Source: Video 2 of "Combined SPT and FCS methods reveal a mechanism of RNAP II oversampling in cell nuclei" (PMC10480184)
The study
The authors combine single-particle tracking (SPT) and fluorescence correlation spectroscopy to measure how RNA polymerase II moves in the nuclei of living human U2OS osteosarcoma cells. They follow RPB1, its catalytic subunit.

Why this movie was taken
It is an example from the SPT part of the work. The cells stably express α-amanitin-resistant RPB1 (N792D) fused to a Halo tag and are kept in α-amanitin so that endogenous RPB1 is not re-expressed. No transcription inhibitor is mentioned for the SPT experiments. A very low dose of the dye JF549 (0.1 nM) labels only a few molecules, so that single ones can be followed. Grey is JF549 fluorescence, in a small, strongly enlarged field where camera pixels are visible as squares. The blue line is not explained in the caption; it is most likely the reconstructed trajectory of the tracked molecule. Imaging used thin inclined-sheet (HILO) illumination at 37 °C. SPT was acquired at 10 ms per frame; no clock is printed and the playback interval is not stated. Scale bar 0.5 µm.

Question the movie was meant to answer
How does an individual RPB1 molecule move while it can be followed?

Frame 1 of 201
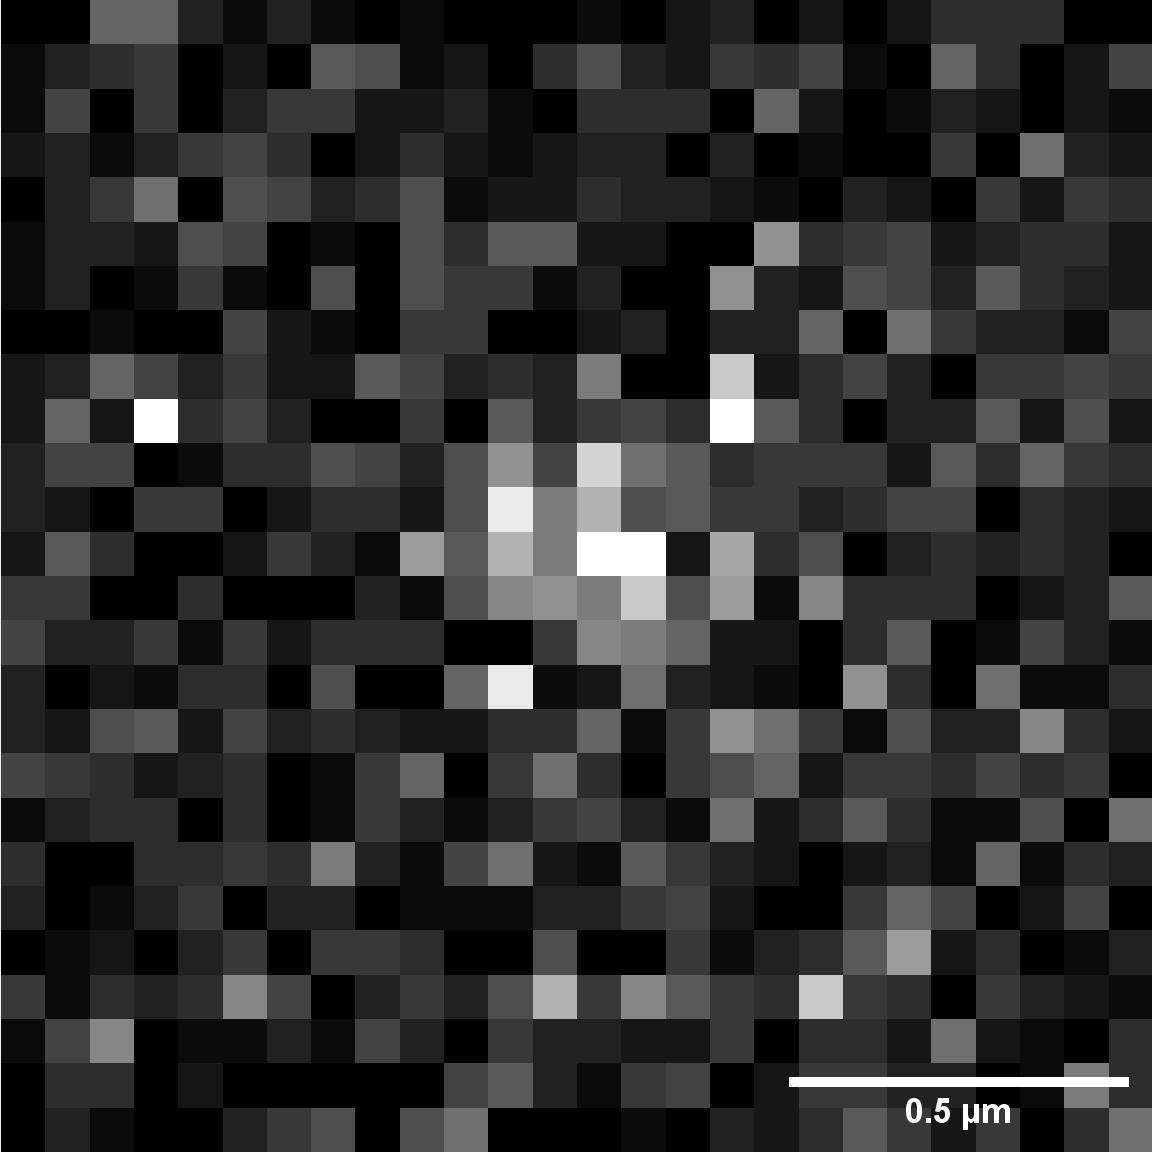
RNA polymerase II is the enzyme that transcribes protein-coding genes, and RPB1 is its largest subunit, forming much of the catalytic site and carrying the long, flexible C-terminal domain. From other work, polymerases in the nucleus exchange between diffusing through the nucleoplasm, brief binding at promoters, and longer engagement with DNA during pausing and elongation. In these cells, α-amanitin blocks and promotes degradation of endogenous RPB1, so the resistant Halo-RPB1 should carry out most transcription. With so few copies labelled, one spot can report one polymerase: a free molecule should cross this roughly 1.7 µm patch of nucleus within a fraction of a second, whereas a chromatin-bound one should only jiggle with its chromatin.

Here a single labelled RPB1 probably sits near the middle of the field, where a cluster of raised pixels about 0.3 µm across stands above the noise. That width is set by diffraction, not by the enzyme, which is some twenty times smaller. Light gathered in one patch within a 10 ms exposure hints at slow movement, since a fast diffuser would smear over several hundred nanometres, but the signal is weak and ragged. No trajectory is drawn yet, so one frame cannot separate bound from mobile RPB1.

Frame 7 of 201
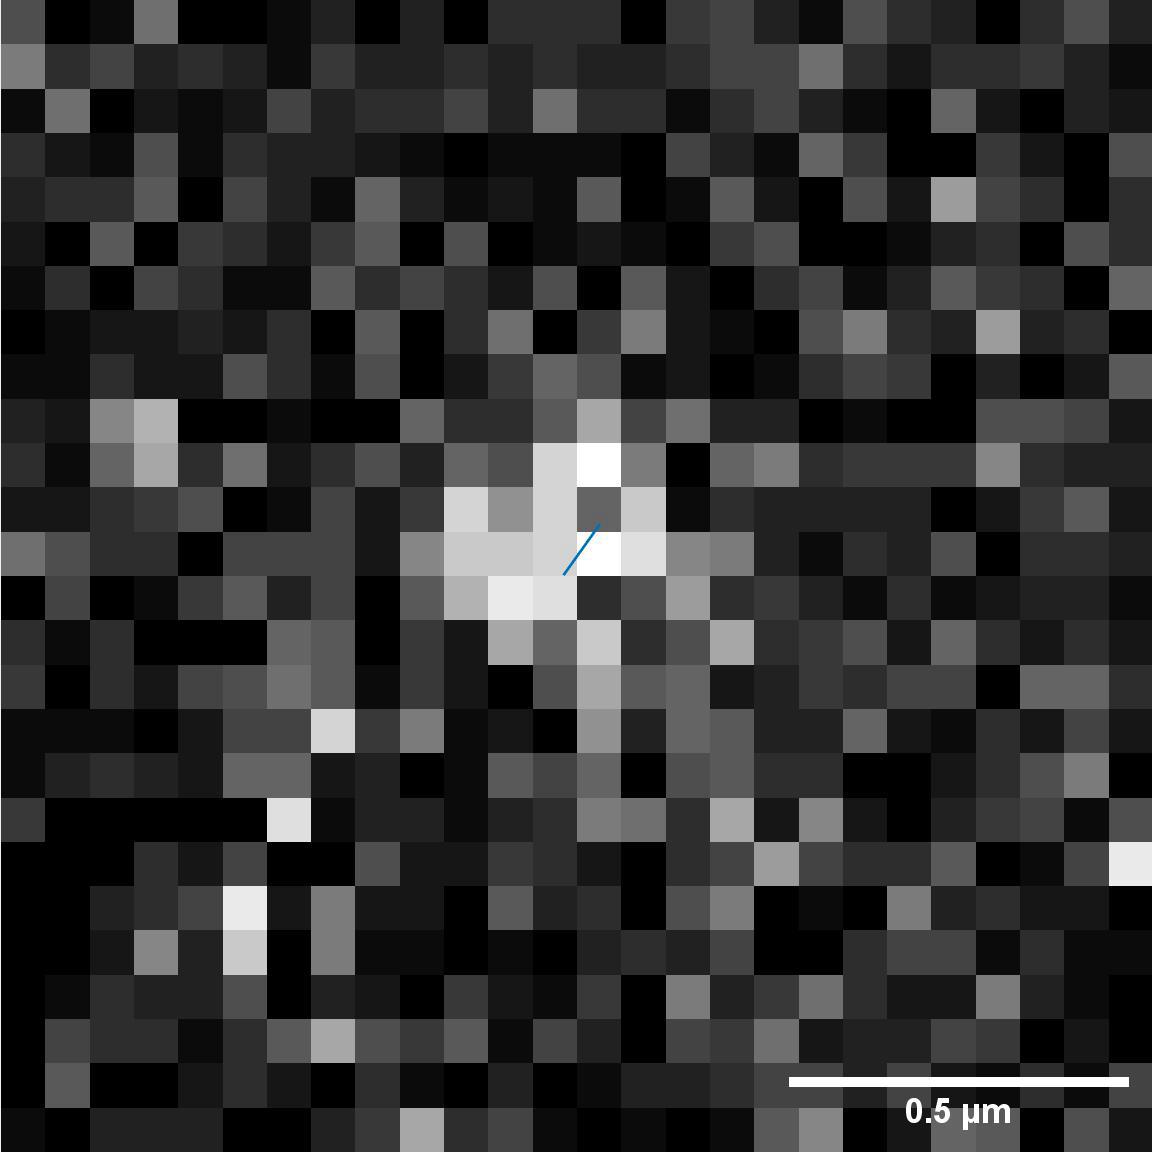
This RNA polymerase II is behaving more like a chromatin-held enzyme than a freely diffusing one. If each movie frame is one 10 ms exposure, the RPB1 signal has stayed within about 0.1–0.2 µm of its starting place for some 60 ms, long enough for a free polymerase moving at a few µm²/s, as measured in other work, to wander most of a micrometre. Its persistence strengthens the earlier hint of slow motion, but it does not say whether the enzyme is at a promoter, paused or elongating, or is simply slowed by weak, repeated contacts.

The first trajectory segment now appears over the spot and is about 90 nm long. That is more than chromatin jiggling usually gives in 10 ms, but with so few photons much of it could be localisation error, so one step cannot show a real displacement. The RPB1 signal dims and recovers without leaving, which fits photon noise, dye flicker or slight axial movement better than unbinding.

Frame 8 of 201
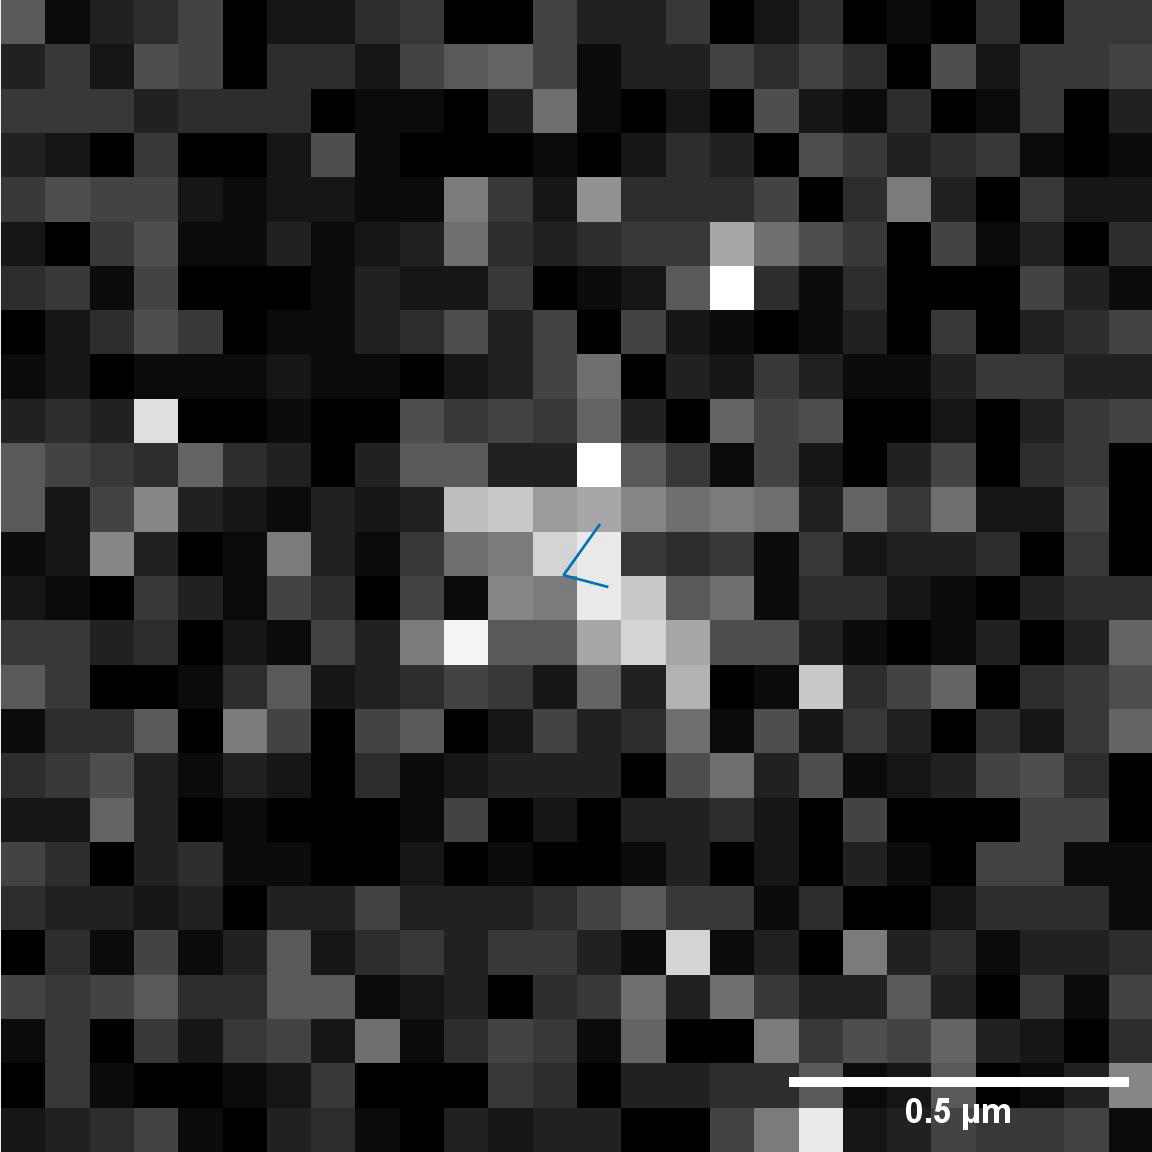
The RPB1 molecule stays in the same small patch of nucleus, and its second step turns sharply instead of carrying it further away. The track turns by about 110° and moves roughly 70 nm; that cancels some of the first step but leaves the polymerase still about 90 nm from where the track began, no nearer and no further. A freely diffusing polymerase at a few µm²/s would typically cover some 300 nm or more in each 10 ms, so this step again favours an enzyme held by chromatin or strongly slowed.

A sharp turn like this is expected of a tethered molecule jostled with its chromatin, but localisation error of about 40 nm would give similar steps and turns even for a motionless one. One turn cannot separate the two. Neither step can be transcription itself: in other work elongating polymerases cover tens of base pairs per second, well under a nanometre per frame. The RPB1 signal is ragged but about as strong as one frame earlier and still at the track, so nothing suggests release.

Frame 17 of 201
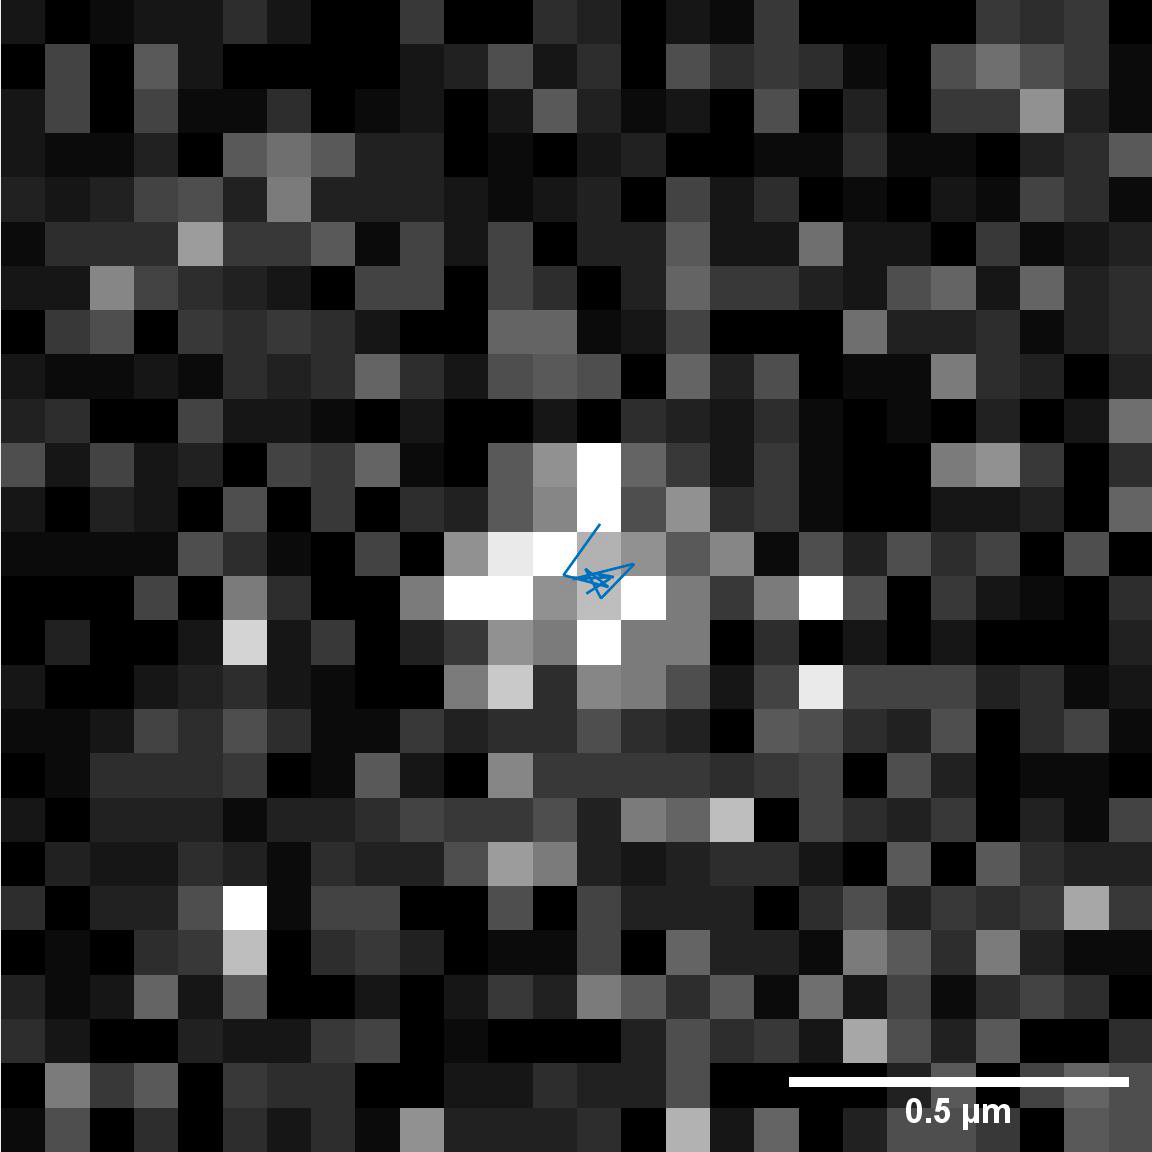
This RNA polymerase II is still held in place: over about 90 ms more (at 10 ms per frame) its track folds back on itself instead of spreading. A free enzyme at a few µm²/s would typically have gone close to 1 µm, yet every RPB1 position so far fits within a patch about 110 nm across. Displacement that does not build up with time is what chromatin binding predicts, and it makes slow but unconfined drift less likely.

Two longer steps of roughly 70 and 95 nm carry the molecule to one side and straight back; the later positions then crowd into about 50 nm. That tightening could suggest a firmer hold, but chance and localisation error are enough to explain it. It also suggests the error may be smaller than the 40 nm considered earlier. The RPB1 signal dips and recovers in place, so there is no sign of release. Some 160 ms of residence still cannot tell promoter binding, pausing and elongation apart.

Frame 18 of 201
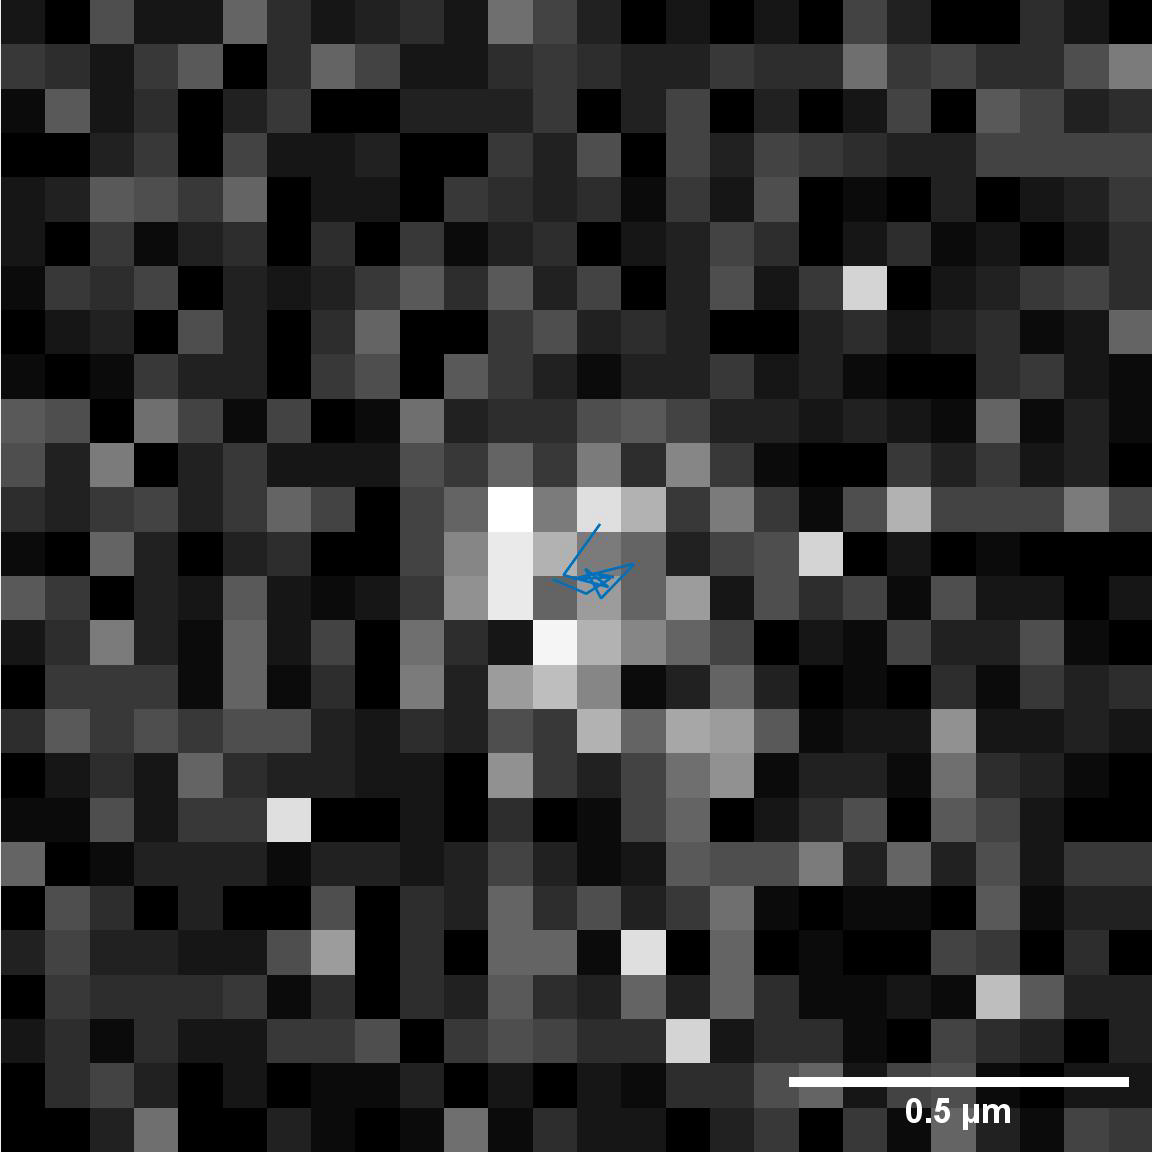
The polymerase makes one more step of about 55 nm, out of the tight cluster of recent positions, but it does not escape. It lands within about 20 nm of the place it reached after its first step, so it is revisiting ground already covered, as expected of an enzyme held on chromatin that jostles around a fixed mean position. The whole track still fits within about 120 nm after some 170 ms.

This step weakens the earlier suggestion that the hold had become firmer: the run of close positions was probably chance. Localisation error of roughly 25–30 nm along each axis would by itself typically give a step this size, so the polymerase may hardly have moved. The RPB1 signal is dimmer and more spread out, with its strongest pixels toward the side of the step. Sparse photons can explain that, though slight axial movement is possible; release is not supported.

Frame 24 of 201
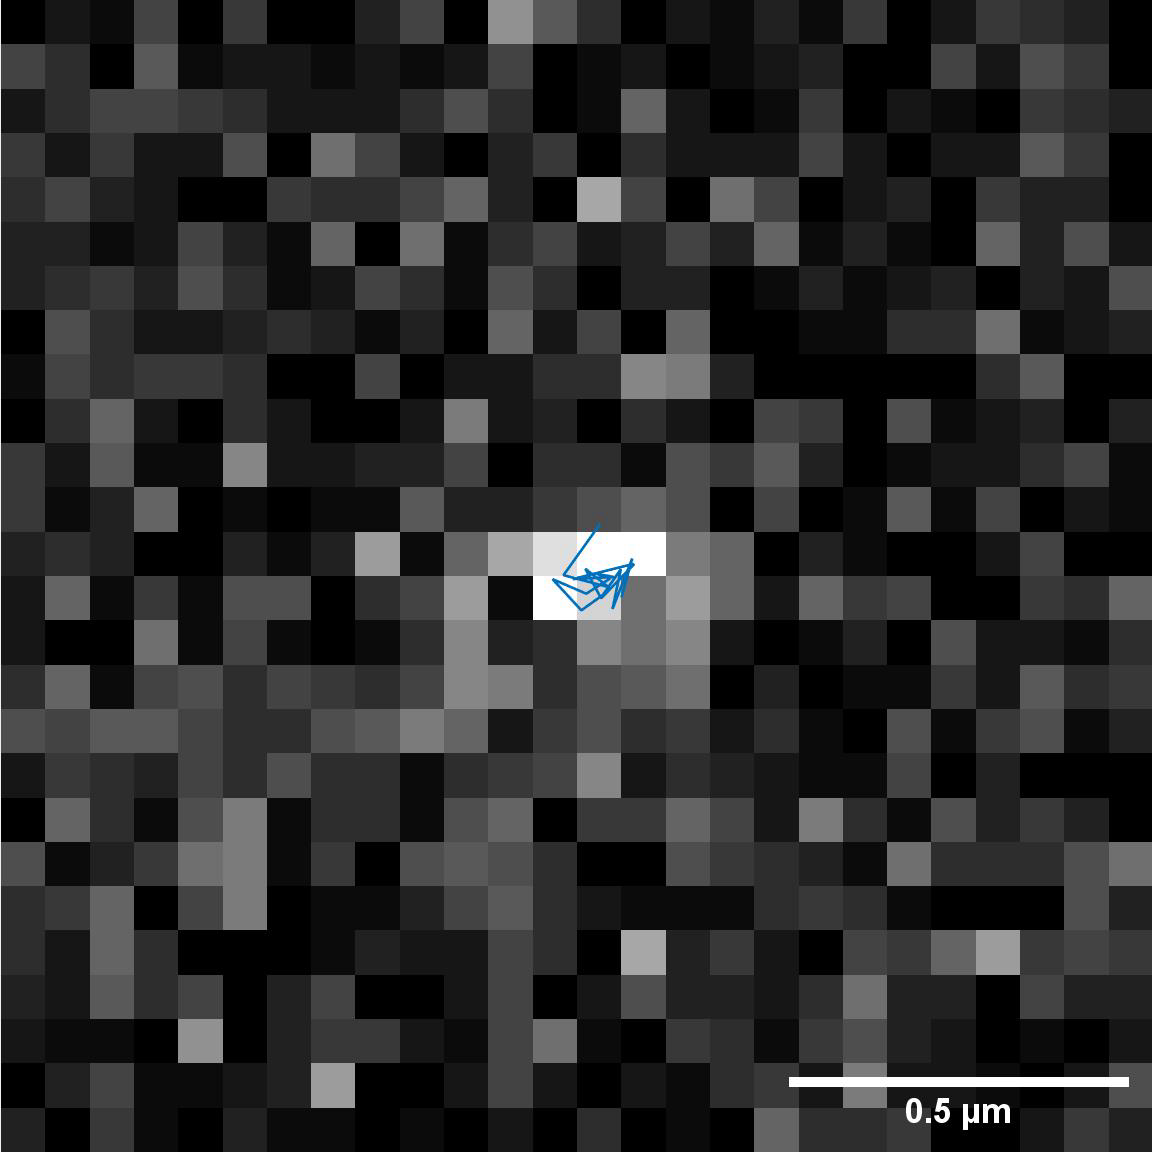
The polymerase is still held: over another 60 ms (at 10 ms per frame) it crosses its small patch and turns back at the edge instead of leaving. From the position it reached last, RPB1 makes a step of about 60 nm that widens the patch slightly, then within some 20 ms more it is at the opposite side, roughly 110 nm away. There its steps reverse one after another, by up to about 70 nm, along nearly the same line.

Successive steps that cancel are the signature of a tethered molecule, but also of localisation error, and neither calls for directed motion. The last few positions all lie on one side, which could be a slow shift of the underlying chromatin; four or so points are too few to tell. After about 230 ms the track still spans only some 130 nm, so stable chromatin binding remains the best reading. The RPB1 signal varies in strength and shape from frame to frame but stays in place.

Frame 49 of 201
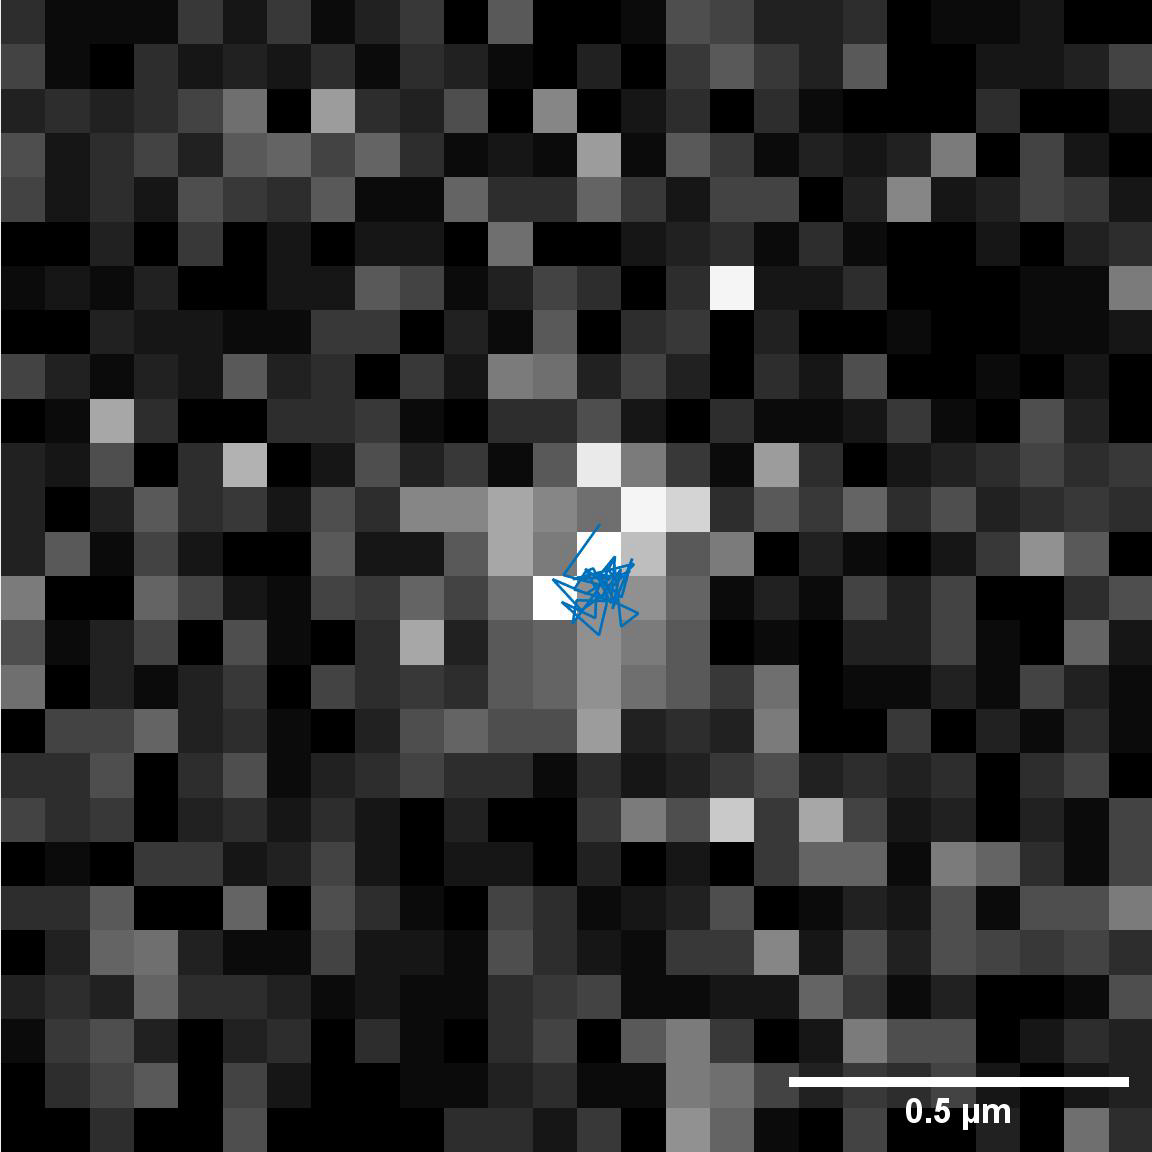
The polymerase remains engaged: over 250 ms more (at 10 ms per frame), RPB1 makes excursions in different directions and is pulled back each time. It goes first to the lower edge on the side where the track had gathered, is back among its central positions by about frame 37, then reaches the opposite lower edge and returned inward by frame 49. This weakens my earlier idea that the underlying chromatin was shifting to one side.

The track now spans about 160 nm, up from 130 nm, but the very first position, an outlier, accounts for much of that. The rest form a roughly round cloud some 120 nm across, as expected from chromatin jostling blurred by localisation error, and more samples alone would widen it slightly.

After some 480 ms, a free polymerase would probably have left this field. Fleeting contact is less likely, but elongation cannot be tested: at known speeds it would cover only about 10 nm.

